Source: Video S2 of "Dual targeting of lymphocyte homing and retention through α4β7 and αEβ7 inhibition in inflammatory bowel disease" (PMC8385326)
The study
The authors use mouse models and patient samples to ask what the integrins α4β7 and αEβ7 each do in T cell traffic in the gut. E-cadherin on epithelial cells is the known ligand of αEβ7.

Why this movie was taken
It is the control for antibody blockade. tdTomato+ OT-1 CD8+ T cells (specific for ovalbumin) were transferred into E-cadherin-CFP mice, which were then given oral cholera toxin:ovalbumin. Three days later they received isotype control antibody; imaging began three hours after that. The opened ileum of an anaesthetised mouse was filmed from the luminal side by two-photon microscopy. Green: intestinal epithelium (E-cadherin-CFP). Blue or purple solid shapes: T cells. Lines: cell paths, coloured by time from blue (early) to red (late). The paper does not explain the small red and yellow spots. Single panel; 35 frames, clock 0 to 14 min 23 s, about 25 s apart if evenly spaced. Scale bar 30 µm.

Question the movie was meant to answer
How do activated T cells move, and where do they go relative to the epithelium, under control antibody?

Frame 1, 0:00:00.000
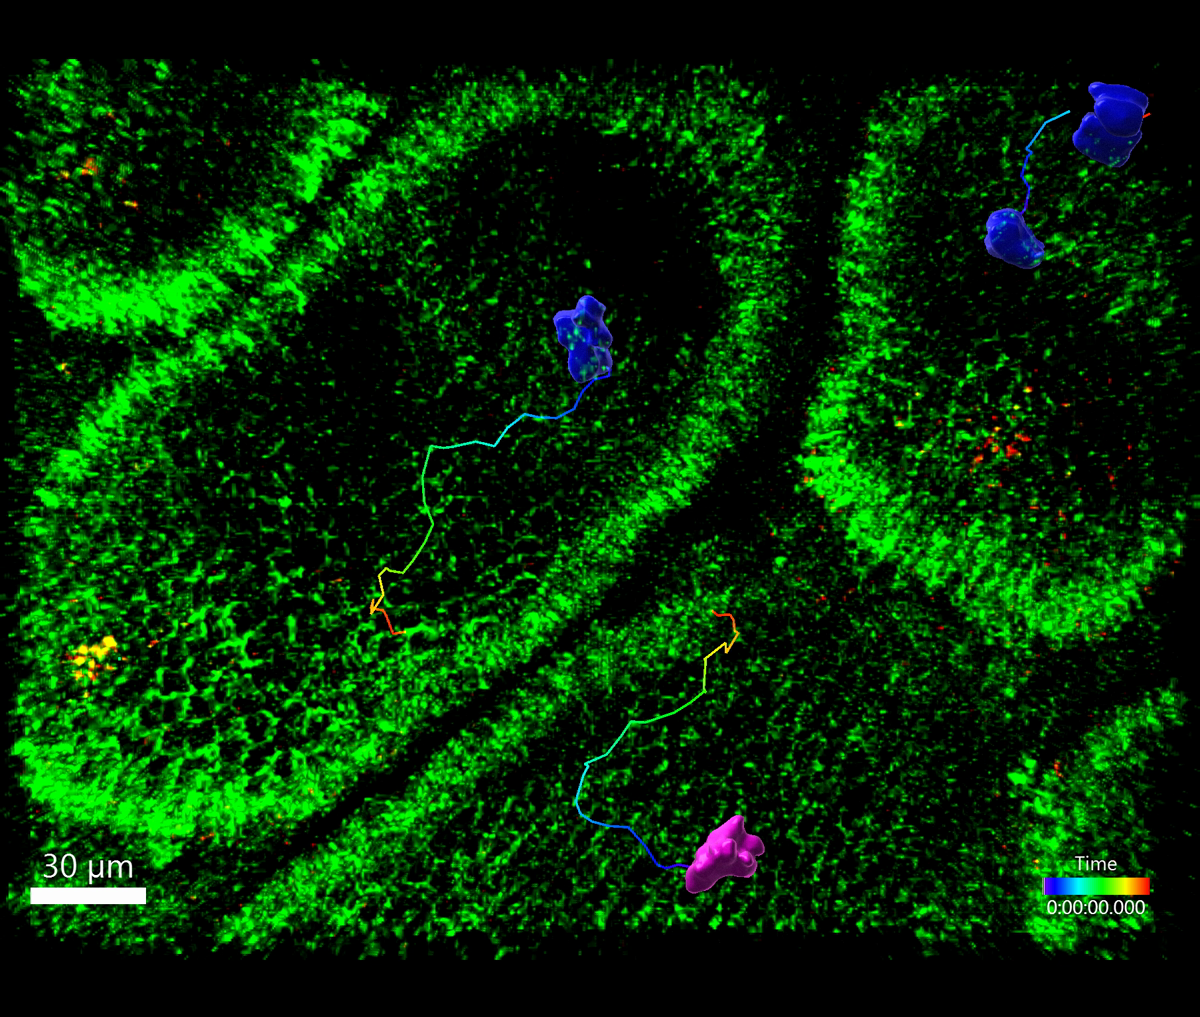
The filmed tissue is the ileal villus, a finger of lamina propria sheathed by one layer of epithelial cells joined through E-cadherin. E-cadherin-CFP outlines several neighbouring villi: dense bands mark epithelium cut side-on, a partial honeycomb marks cell borders met face-on, signal-poor cores are probably lamina propria, and the dark clefts between villi are lumen.

Activated CD8+ T cells are known to enter the villus from blood, crawl through the lamina propria, and in some cases lodge between epithelial cells, where αEβ7 can bind E-cadherin. Three days after oral antigen, these OT-1 cells should be activated effectors. Isotype antibody should leave their integrins free, so this film sets the baseline for blockade.

At time zero, about four T cells are present, none in the lumen. One lies near the signal-poor core of a large villus, another amid E-cadherin signal in the villus beside it, and the rest are clustered in a third. Their lobed, uneven outlines suit amoeboid crawling, though a single frame cannot show movement. The tracks, drawn ahead, predict that the first two will each travel roughly 125 µm, about 9 µm/min, the first toward the honeycomb epithelium. Whether any cell truly enters the epithelium is uncertain, because this flattened view can superimpose layers.

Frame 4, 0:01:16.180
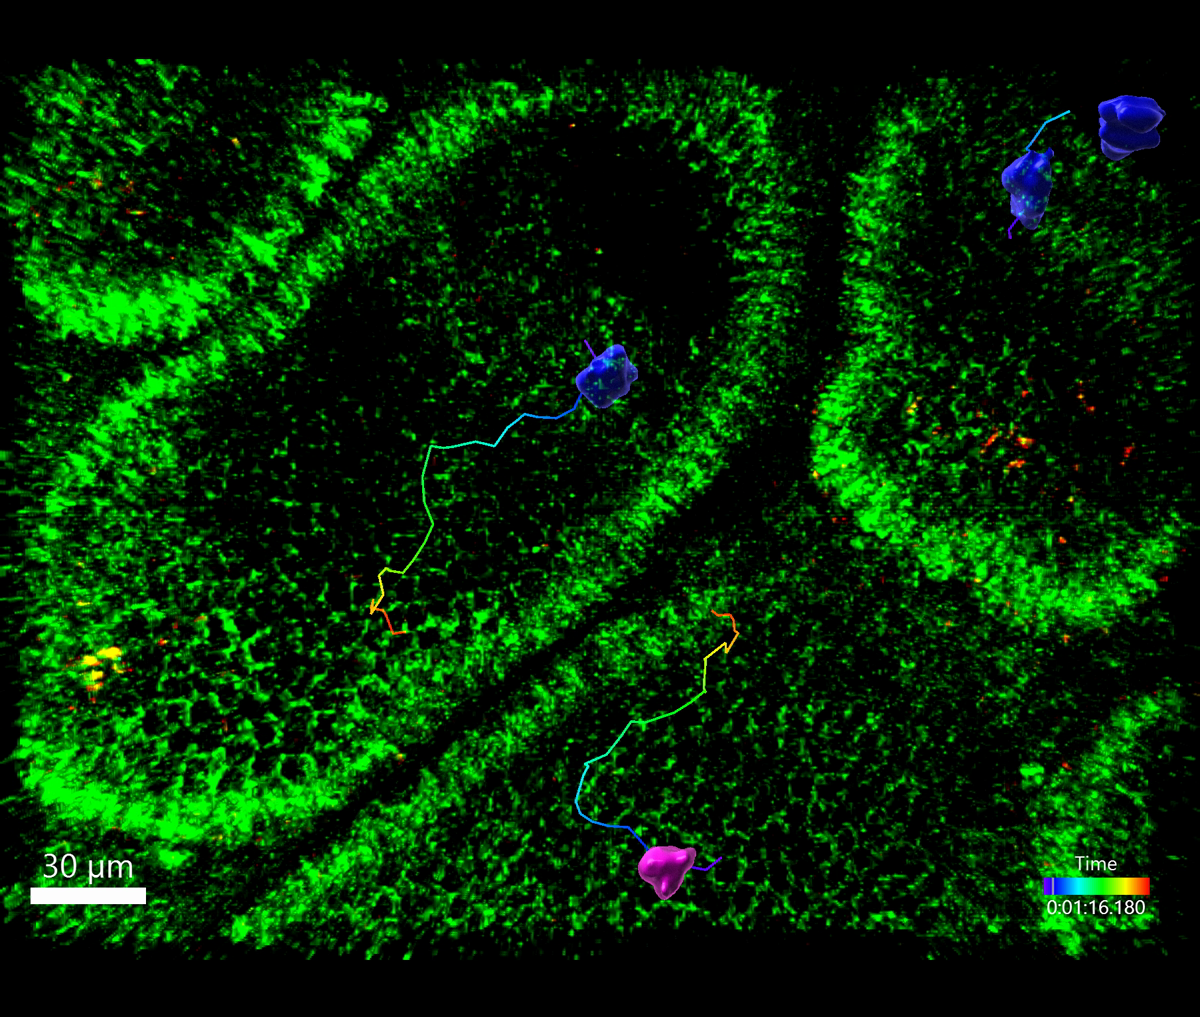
Three T cells are now clearly crawling, each on its own heading, which confirms the motility that the first frame could only suggest. The cell in the core of the large villus moves about 10 µm and stalls near the end, shifting from long and lobed to compact. Its neighbour in the next villus covers about 16 µm (roughly 12 µm/min), stretching into a dumbbell before drawing together. The lone cell in the third villus advances about 14 µm toward the pair nearby, elongating along its path.

These stretch-and-gather cycles fit amoeboid migration, in which actin probably pushes the front and myosin contraction retrieves the rear; neither is labelled. The different headings argue against tissue drift as the cause. The pair shifts only about 5 µm, little more than the villi themselves move, so it may be staying put.

The epithelium's E-cadherin pattern stays intact, and no cell visibly enters a side-on epithelial band.

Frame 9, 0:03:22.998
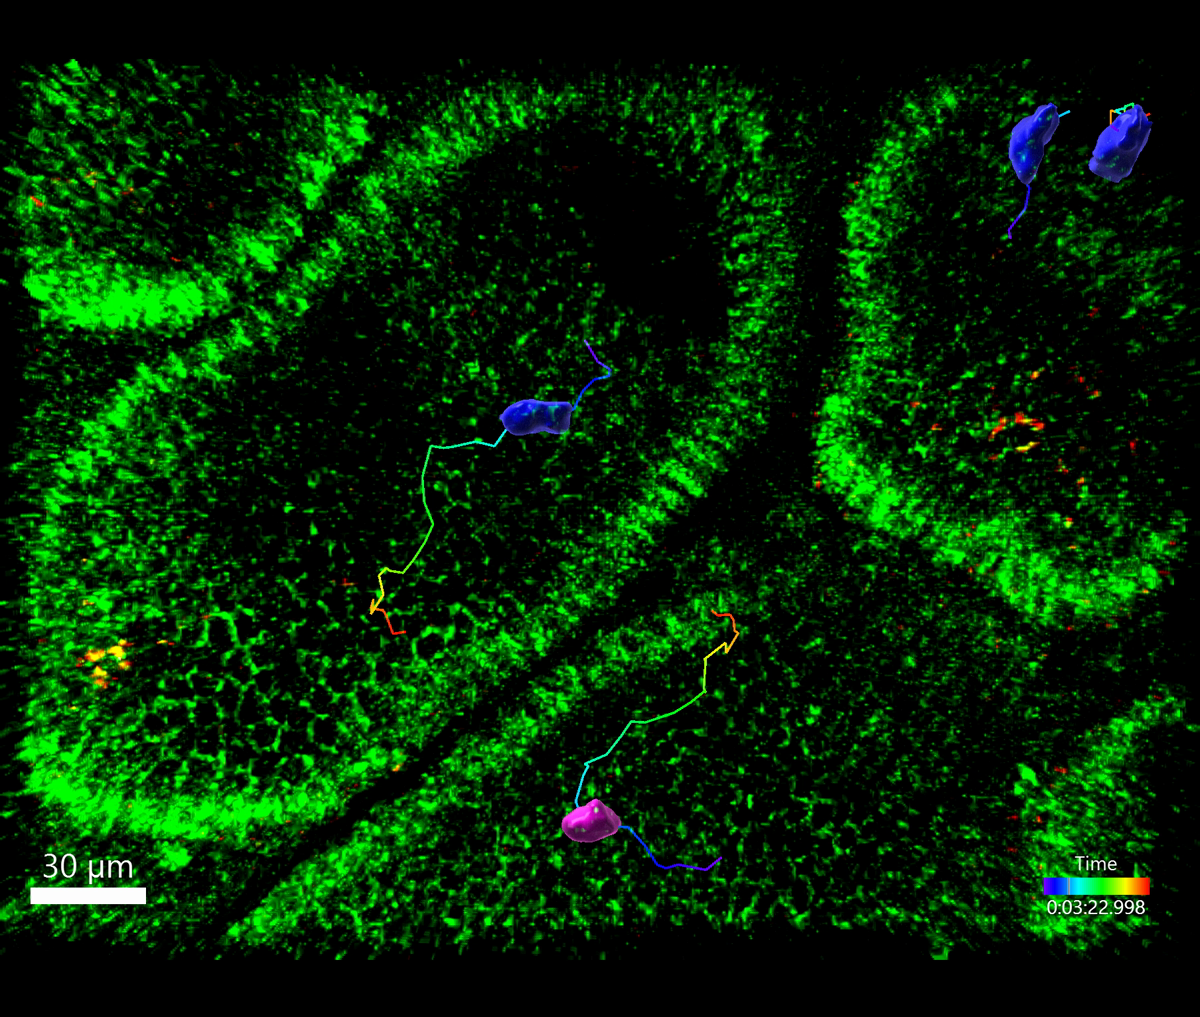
The T cells keep patrolling inside the villi, and their speed varies within each run. The cell in the large villus leaves its stall: it moves about 4 µm per step at first, then about 5 µm, covering roughly 21 µm in all. It splits briefly into two lobes before straightening along its path, perhaps trying rival protrusions until one wins. Its neighbour covers about 23 µm (11 µm/min), fastest midway, then slows as a compact cell just before its track bends toward the side-on epithelium. The cell in the third villus advances about 11 µm, mostly early, then nearly stops while staying elongated.

The "pair" there now reads as one reshaping cell with little net movement, so it may have been a single cleft cell or two overlapping ones.

Motile and lingering cells thus coexist, possibly through differences in local contacts or chemokine cues. The side-on E-cadherin bands hold, but the face-on honeycomb has lost roughly a quarter of its bright signal since the start. A small shift in depth or bleaching would do this without any change in the junctions. No entry into side-on epithelium is visible.

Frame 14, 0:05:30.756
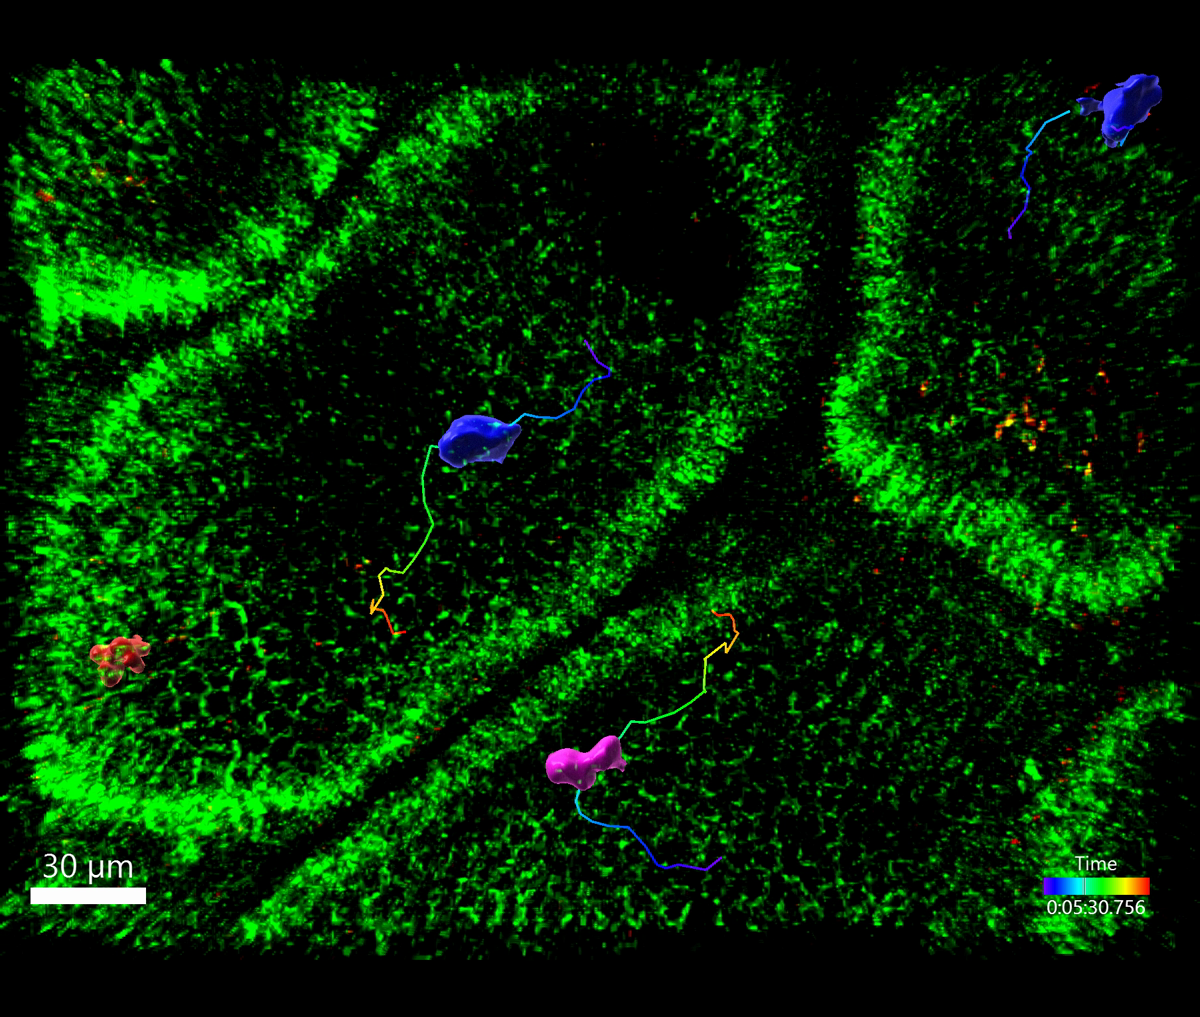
The T cells keep patrolling, and two of them visibly repolarise. The cell in the lower villus turns from its earlier course toward the side-on epithelium and moves about 15 µm (7 µm/min). It elongates in the new direction, spreads into two frontal lobes with a trailing tail, then withdraws the tail and extends one lobe along its coming path. This suggests competing protrusions before one front wins. The large villus cell first rounds up and creeps at about 3 µm per step, then lengthens and speeds to about 5 µm, netting roughly 16 µm.

The third villus cell resumes crawling, travels about 15 µm and reaches the lingering cell. About 50 s before the end its smooth surface gives way for one frame to a blocky patch on its track, most likely its unrendered tdTomato; the surface then returns, overlapping its neighbour. Finally only a sliver is left beside one main surface, so the two cells may touch or overlap in depth. Neither fusion nor death is shown.

A solid shape newly covers signal already stationary in the face-on epithelium. It could be a lodged T cell or autofluorescence, but not a new arrival. No entry into side-on epithelium is visible.

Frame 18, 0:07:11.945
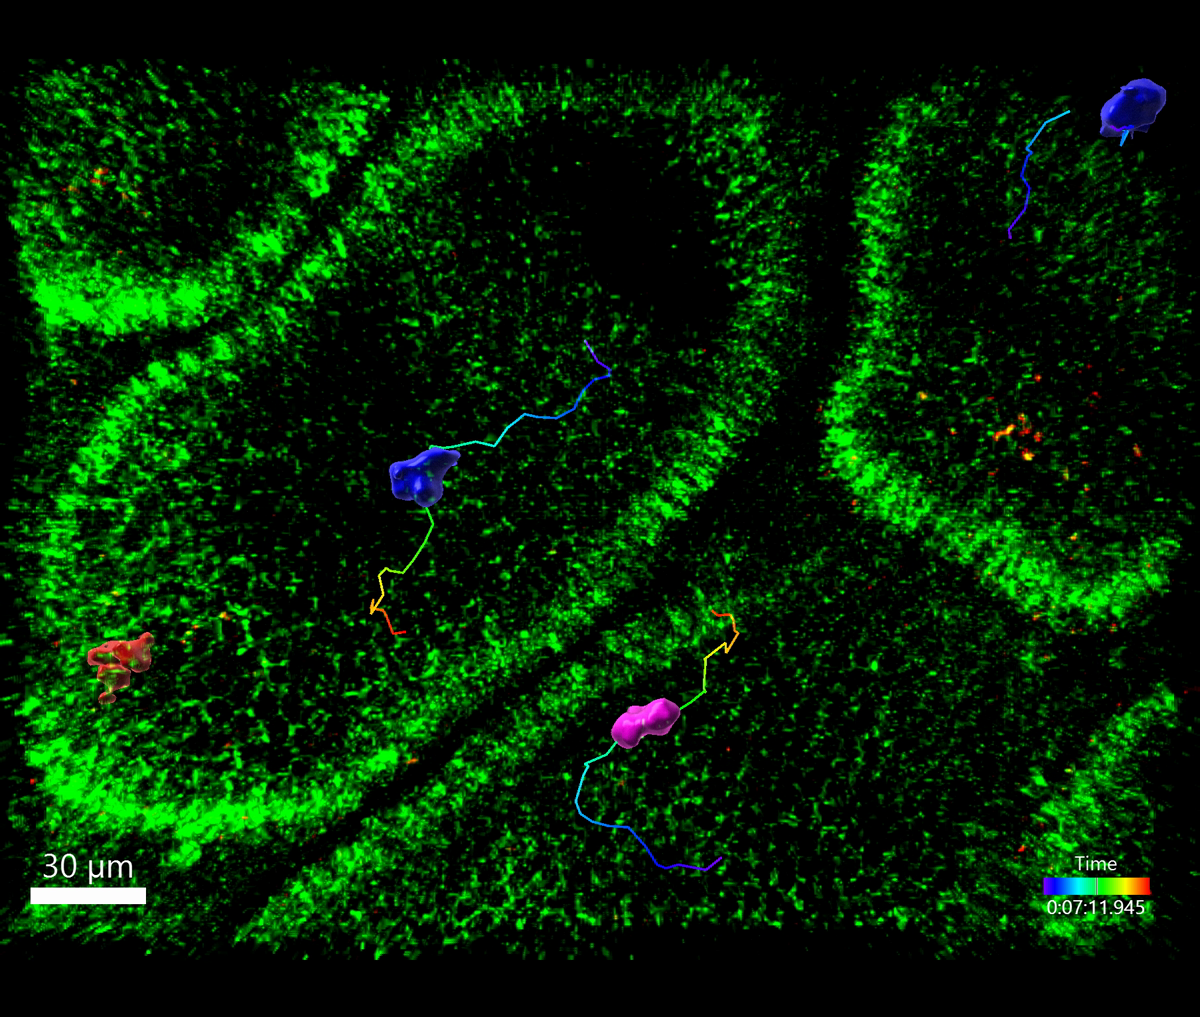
The two patrolling T cells speed up but move in different ways. The lower villus cell draws in its trailing lobe and becomes first a straight rod, then a compact teardrop, then a two-lobed form along its path. It advances steadily at 4-7 µm per step, about 19 µm in all (11 µm/min). Its course runs roughly parallel to the nearby side-on epithelium, so its earlier turn has brought it alongside the band rather than into it.

The large villus cell surges about 7 µm, nearly stalls, then spreads into two diverging lobes. It moves off in the direction of the lower lobe, turning toward the face-on epithelium. This again fits competing fronts, with actin and myosin probably settling the winner.

The third villus cell reshapes in place, probably held by local contacts or confinement. The solid over the face-on epithelium vanishes and returns above stationary signal, so its outline reflects detection, not a cell arriving or leaving. The side-on E-cadherin bands persist while the honeycomb keeps thinning, to a little over half its starting signal, and no clear epithelial entry is seen.

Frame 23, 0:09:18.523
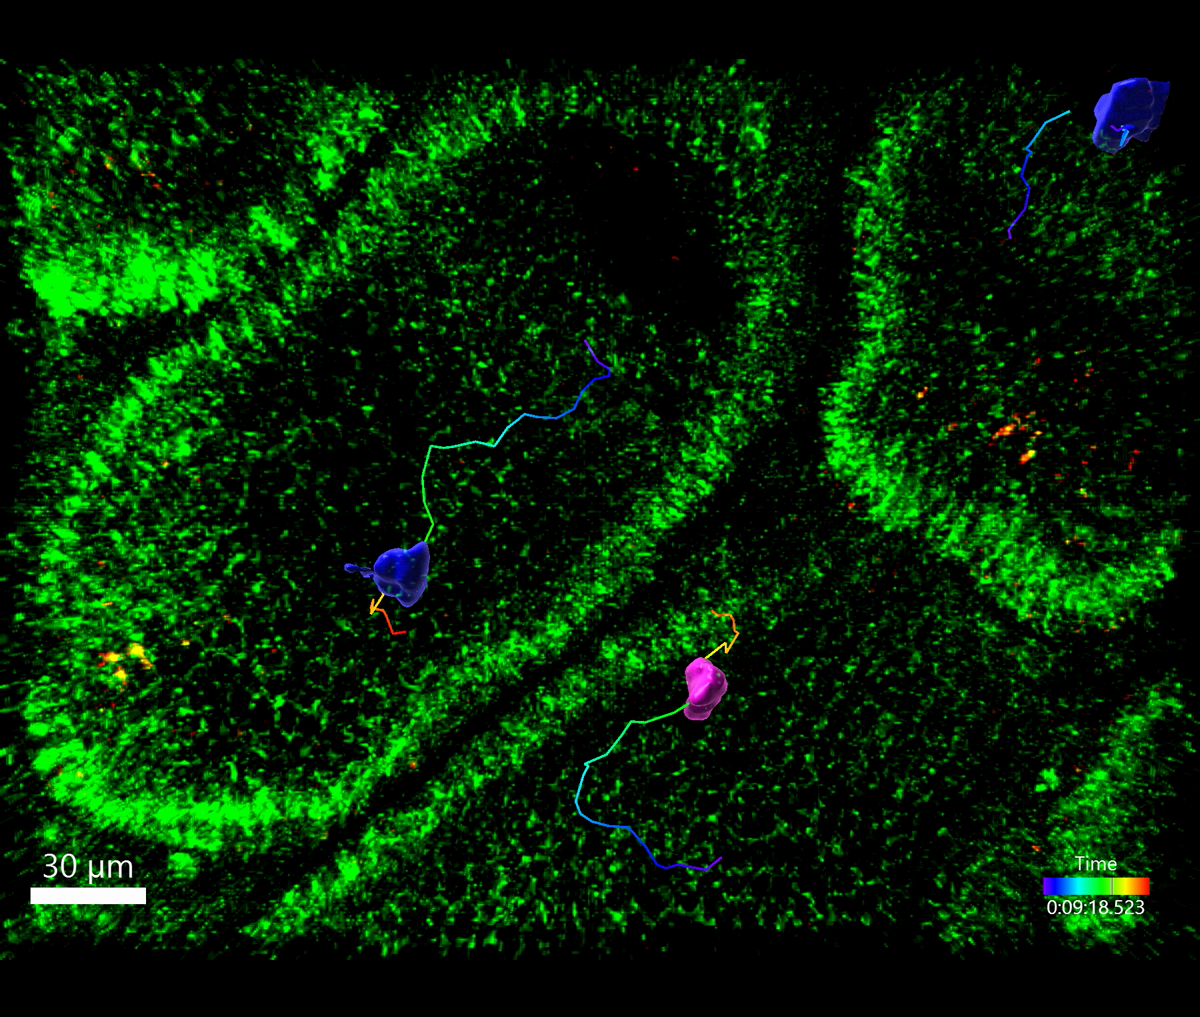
The two patrolling T cells now fall out of step: one keeps travelling while the other brakes. The large villus cell resolves its competing lobes by lengthening along the lower course, then advances steadily at 5-7 µm per step, about 26 µm in all (12 µm/min). By the end it is compact, with a thin process about 8 µm long projecting sideways. This may be a side protrusion probing the tissue, although the surface rendering could have joined stray signal to the cell.

The lower villus cell covers about 18 µm, mostly early, then slows to 1-2 µm per step. It gathers into a wedge and turns its long axis toward the side-on epithelium, still separated from that band. Local contact, confinement or repolarisation could explain the slowing; αEβ7 binding cannot be inferred.

The third villus surface broadens into several lobes, to about 1.5 times its earlier footprint, then narrows without leaving its site. One spreading cell could do this, or two cells drawn under one surface. The side-on E-cadherin bands persist, but the honeycomb is now less than half its starting signal, probably through a change in depth with some bleaching. No cell visibly enters side-on epithelium.

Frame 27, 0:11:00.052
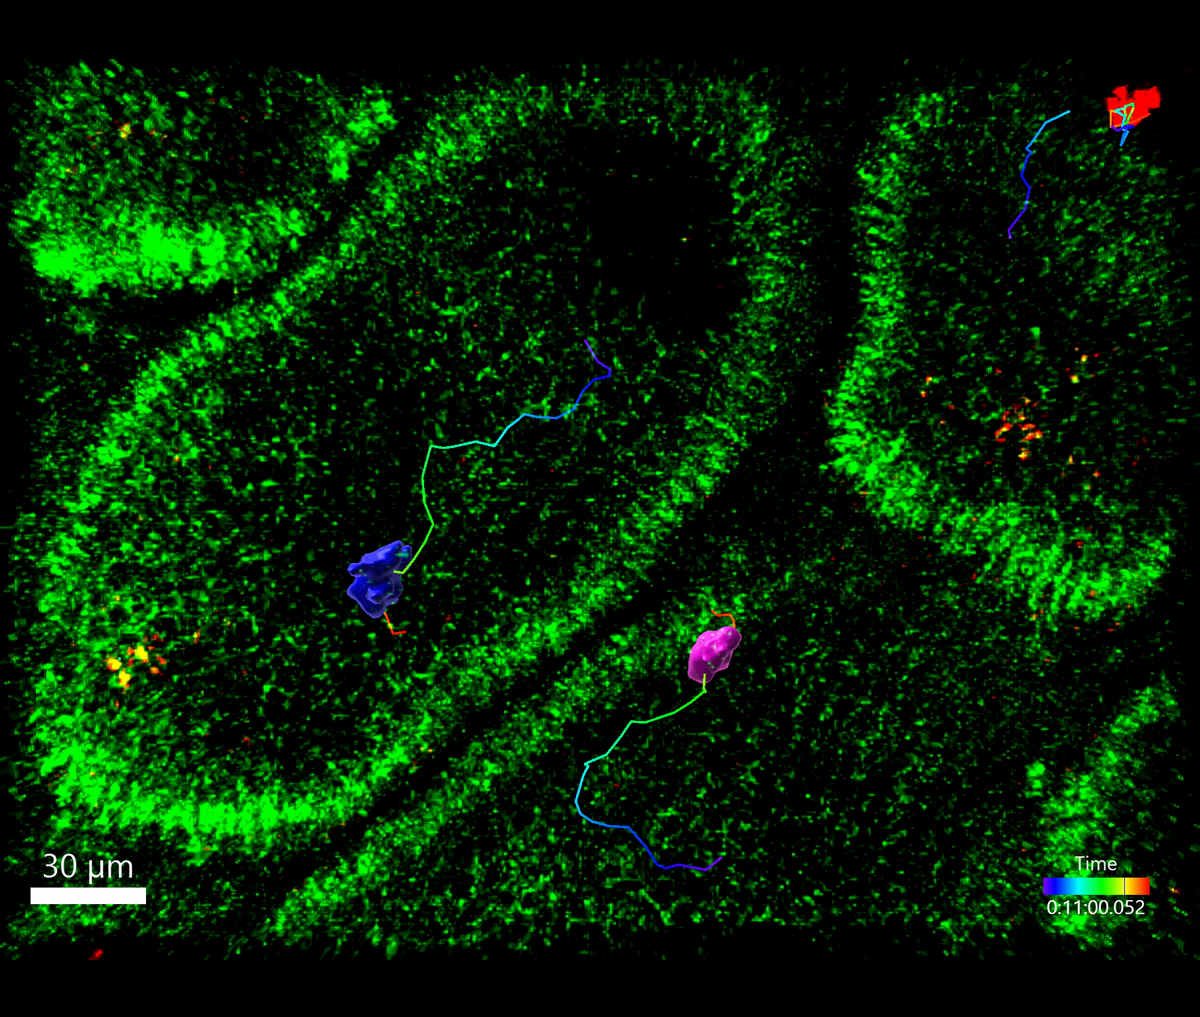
The two patrolling T cells swap roles: the large villus cell brakes while the lower villus cell resumes its approach to the side-on epithelium. The large villus cell shifts only about 6 µm, mostly at first. Its thin side process thickens into the body, which moves into the space the process had occupied. This favours a real protrusion over stray signal. The cell then nearly stalls, passing through a wedge to a two-lobed form, perhaps as a new front is selected.

The lower villus cell advances about 10 µm (6 µm/min), pauses as a compact wedge, then lengthens along its coming path. Its front now reaches the inner edge of the epithelial band where the band fades. It may be contacting the epithelium's basal side, but overlap in depth is possible, so neither entry nor αEβ7 binding is established.

A blocky patch replaces the third villus cell's smooth surface at the same site, probably a rendering change rather than death or departure.

